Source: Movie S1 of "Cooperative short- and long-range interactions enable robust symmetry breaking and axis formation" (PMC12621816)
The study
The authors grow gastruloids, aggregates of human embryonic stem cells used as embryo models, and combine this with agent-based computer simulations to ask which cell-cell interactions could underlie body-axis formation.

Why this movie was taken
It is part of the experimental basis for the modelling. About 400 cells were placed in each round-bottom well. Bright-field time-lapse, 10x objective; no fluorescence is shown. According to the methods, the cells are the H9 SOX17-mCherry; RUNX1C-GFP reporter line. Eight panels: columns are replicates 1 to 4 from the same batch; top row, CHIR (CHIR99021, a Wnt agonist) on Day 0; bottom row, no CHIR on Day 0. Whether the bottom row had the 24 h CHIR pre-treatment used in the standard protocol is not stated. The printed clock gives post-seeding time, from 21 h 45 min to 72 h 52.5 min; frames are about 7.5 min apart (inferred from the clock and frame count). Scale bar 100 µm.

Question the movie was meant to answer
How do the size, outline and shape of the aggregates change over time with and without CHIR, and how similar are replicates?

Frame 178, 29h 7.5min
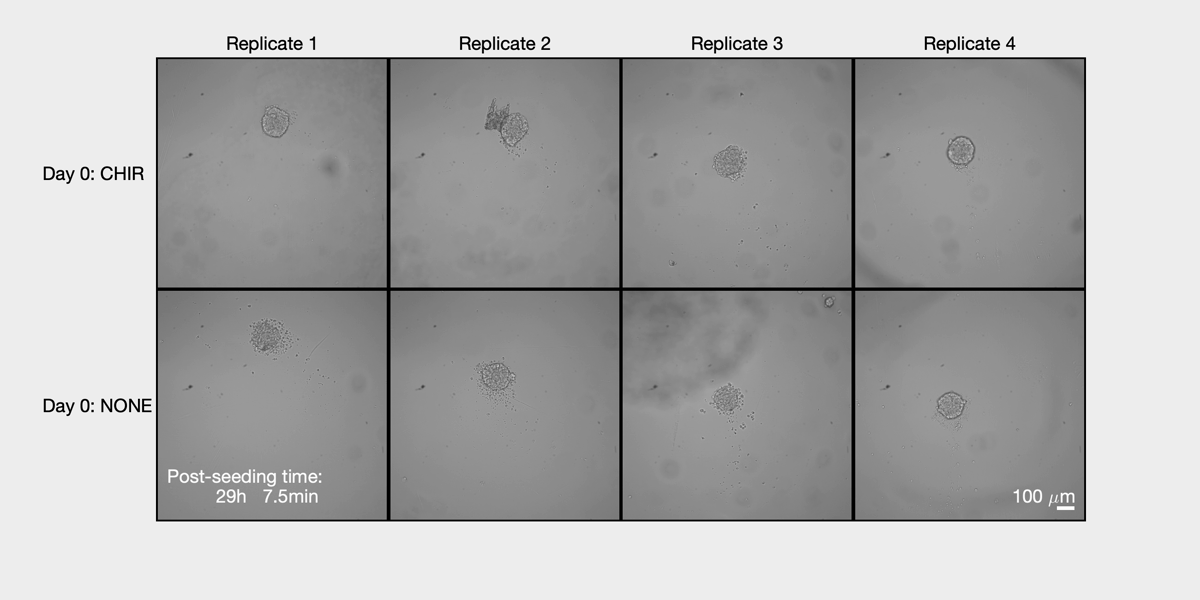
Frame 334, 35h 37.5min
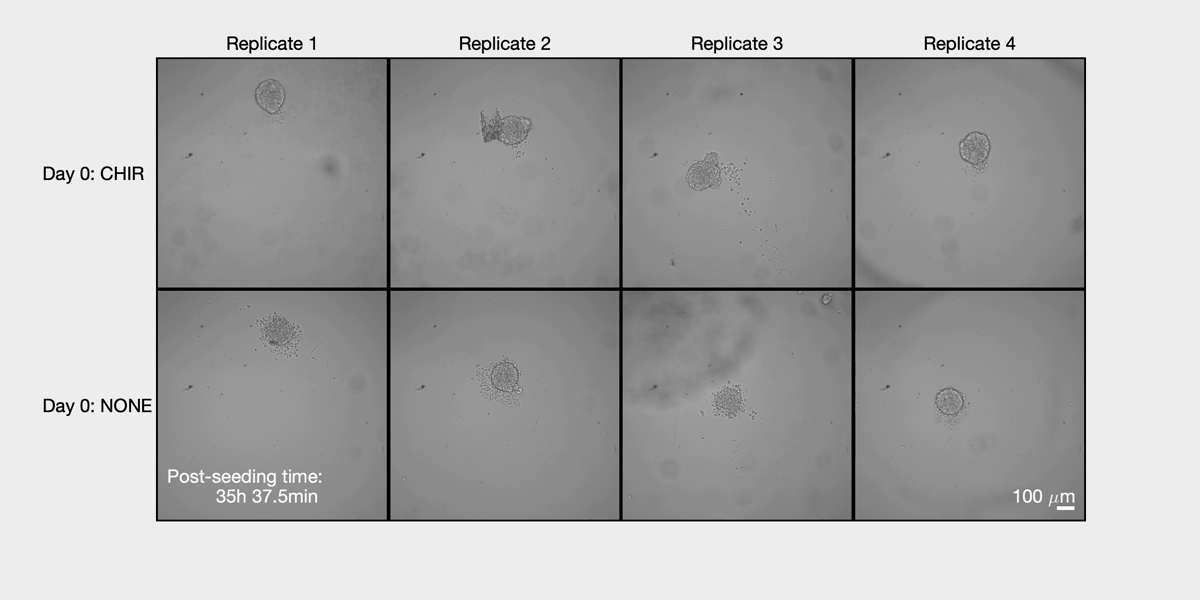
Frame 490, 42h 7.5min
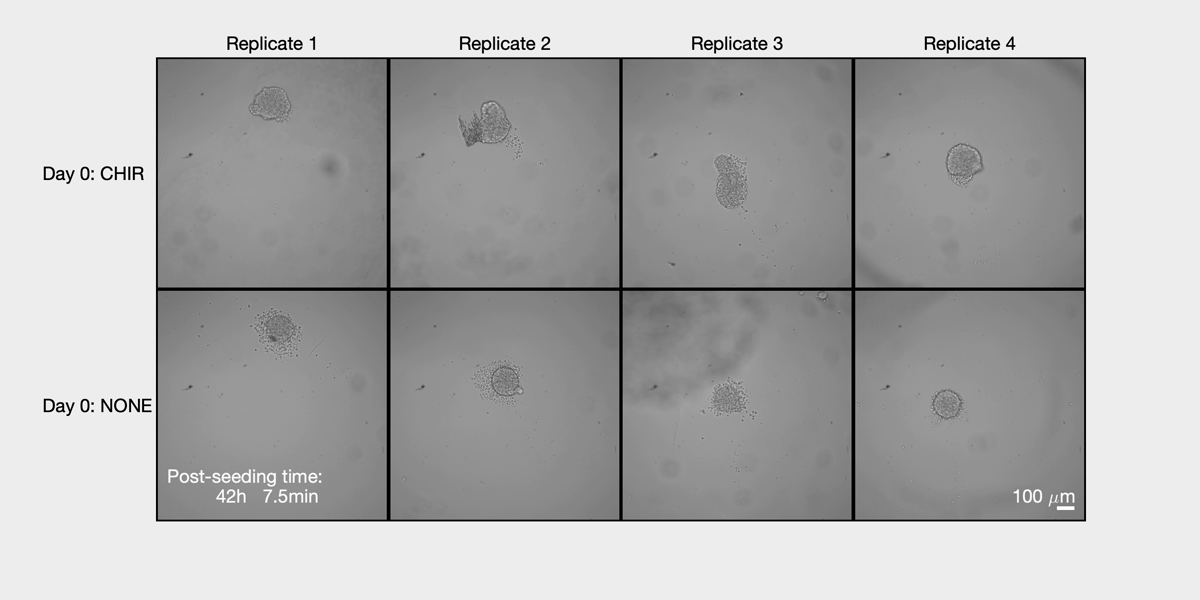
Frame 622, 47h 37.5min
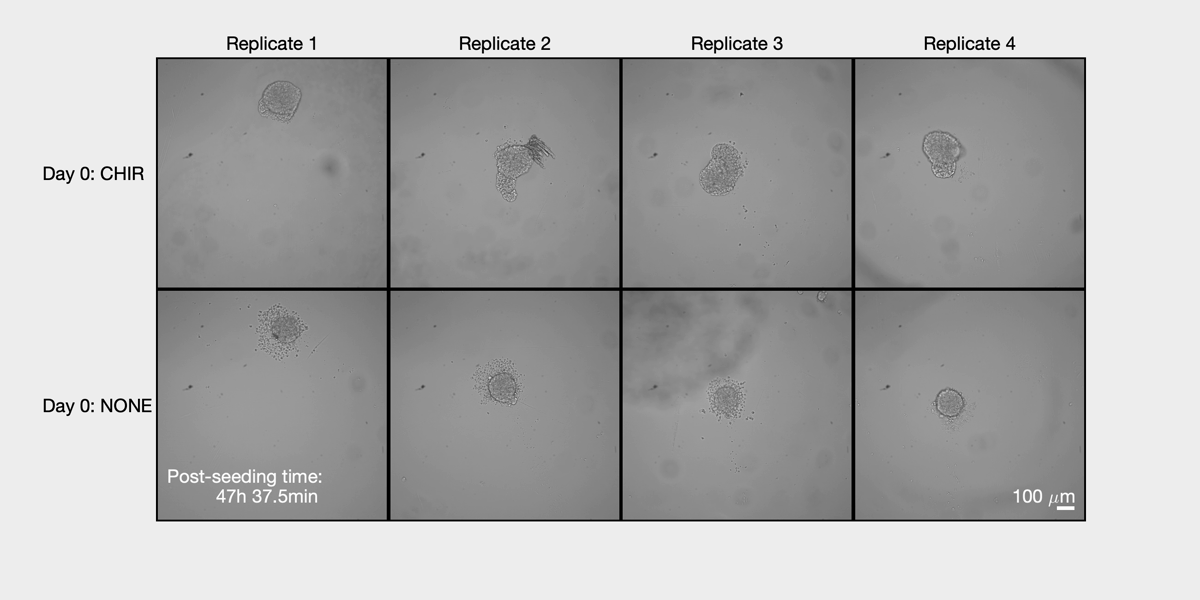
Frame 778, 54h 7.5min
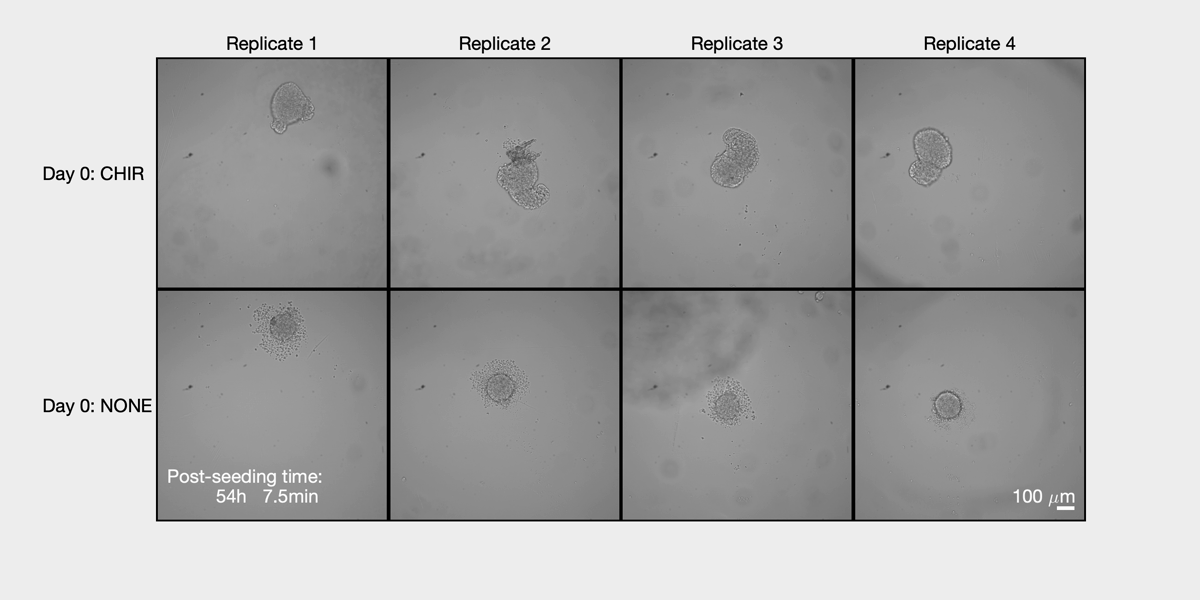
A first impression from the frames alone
One lobe changes from smooth-edged to cobbled while it extends into a finger. Seen in frames: the same identifiable lobe stands out with a bright, smooth rim to about 43 h, then looks granular and cobbled from about 45 h as a narrow finger, and stays cobbled to the end. This suggests that the cobbled texture can arise within a lobe rather than only by sorting of already coarse cells. Inference: an epithelial-like tissue may loosen during or just before extension, as in an epithelial-to-mesenchymal transition. The aggregate is turning at the same time, so focus and thickness could contribute.

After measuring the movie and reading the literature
Lobe's smooth-to-cobbled switch: focus or real?
One lobe of a single rolling human gastruloid looks smooth, then evenly granular from 45 hours; earlier granular spells and a return to the bright look make tilt and focus the likelier cause, but a direct test against rolling was inconclusive and a real change is not excluded.

First, what the evidence does not settle. The decisive test, a focal stack, cannot be run on this movie. The nearest substitute, asking whether texture changes when the aggregate turns, was inconclusive: over 19 consecutive frame pairs, rho was 0.42 with p 0.075, and three other measures of movement showed no link. I therefore cannot say whether the lobe's tissue changed. Tilt and focus remain the likeliest account, at about 60%.

What is seen concerns one lobe in one of four CHIR aggregates. It is bright-rimmed at about 41-42 h, and an evenly granular, narrower finger from 45 h, with cobbles visible to the end. The step is above noise: a fine-to-coarse contrast ratio reaches 7 in 0 of 26 frames before and 9 of 10 after, while bodies of four other aggregates show no comparable step in 240 intervals. This speaks for a real change in what the camera sees.

It is not a simple one-way conversion. The lobe also looked granular at 39.6 h and at 42.8-43.1 h, and its bright rim returned at 43.6-44.9 h. That reversal is clearer by eye than in the numbers, where it is about the size of ordinary scatter. Afterwards 6 of 13 sampled frames return to the earlier range. The step itself is mainly loss of a broad bright gradient; fine grain had risen by about a fifth beforehand. A bud that stops acting as a tilted or defocused lens would do this. In replicate 4, a blurred smooth bump and a sharp cobbled lobe lie side by side with very different ratios, and slight artificial blur moves the ratio strongly. But plain blur would also erase fine contrast that the bright phase kept, so thickness and tilt must be invoked, and neither was measured.

The stronger reading, loosening before extension, is not shown. The lobe had narrowed before the step, no adhesion or cell-state marker was imaged, and a cell spans two to three pixels. Replicates 3 and 4 show lobes granular from first clear view, replicate 1 is ambiguous, and none of four no-CHIR aggregates shows a granular finger in sampled frames. The other movies are simulations or software guidance.

The source paper, in the parts read, does not discuss lobe texture; Fig. 1B and Fig. S1 show granular lobes without comment. The nearest paper opened, in mouse, reports E-cadherin loss and sorting with tip cells staying epithelial (PMC9033300). A gradual real coarsening stays possible.

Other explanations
1) Real gradual coarsening or thinning of the lobe over 40-50 h, made visible by a change of view, about 27%. For: fine contrast rises before the step, the post-45 h ratio is above every earlier value, and cobbles persist. Against: 6 of 13 later frames return to the earlier ratio; thickness alone could do the same.
2) Rapid loosening (EMT-like) before or during extension at 43-45 h, about 10%. For: lasting granular look and a step above noise. Against: the bright rim returned in between; the width had already fallen to about 18 px by 44-45 h, before the step, though width is a projection; 7.5 min is fast for a tissue change (inference); no marker imaged.
3) Influx of already coarse cells by sorting, about 3%: cannot be resolved at 2-3 px per cell.
The attached dark mass makes this aggregate atypical.

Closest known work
Nearest opened: PMC9033300 (passages): mouse gastruloids lose and fragment E-cadherin contacts, and E-cadherin islands flow to the protruding tip. Same: adhesion reorganises around polarisation. Differs: mouse, fluorescence, tip cells stay epithelial without EMT, sorting invoked. Left as new: only a possible in-place texture change of one human lobe, with cause untested.
PMC10866519 (passages): mouse elongation by crawling plus differential adhesion; outlines, not texture.
PMC13120680 and PMC13160121: abstract openings only; cadherin switching in human streak cells, and segregation in optogenetic WNT human aggregates; neither concerns lobe texture in bright field.
No paper on a lobe's smooth-to-cobbled change was found in openly licensed titles and abstracts.

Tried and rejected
Automatic lobe segmentation failed (debris joined, dark body taken as mass); hand-placed, jittered circles were used, unblinded. Lobe brightness as a focus proxy: rejected (rho -0.16, p 0.35 overall; -0.35, p 0.08 before 45 h). My first claim that the step coincides with an abrupt turn is withdrawn: the 28-degree jump in mass-to-lobe direction falls one interval later, at 559-562. My first claim that fine grain hardly changes is narrowed: it rises about 20-25%, mostly before the step. Silhouette area without the mass stayed about 1800-2100 px; true lobe length could not be measured through the roll. The ratio is not a pure cobble readout: late frames score 3.7-4.2 while cobbles are visible.

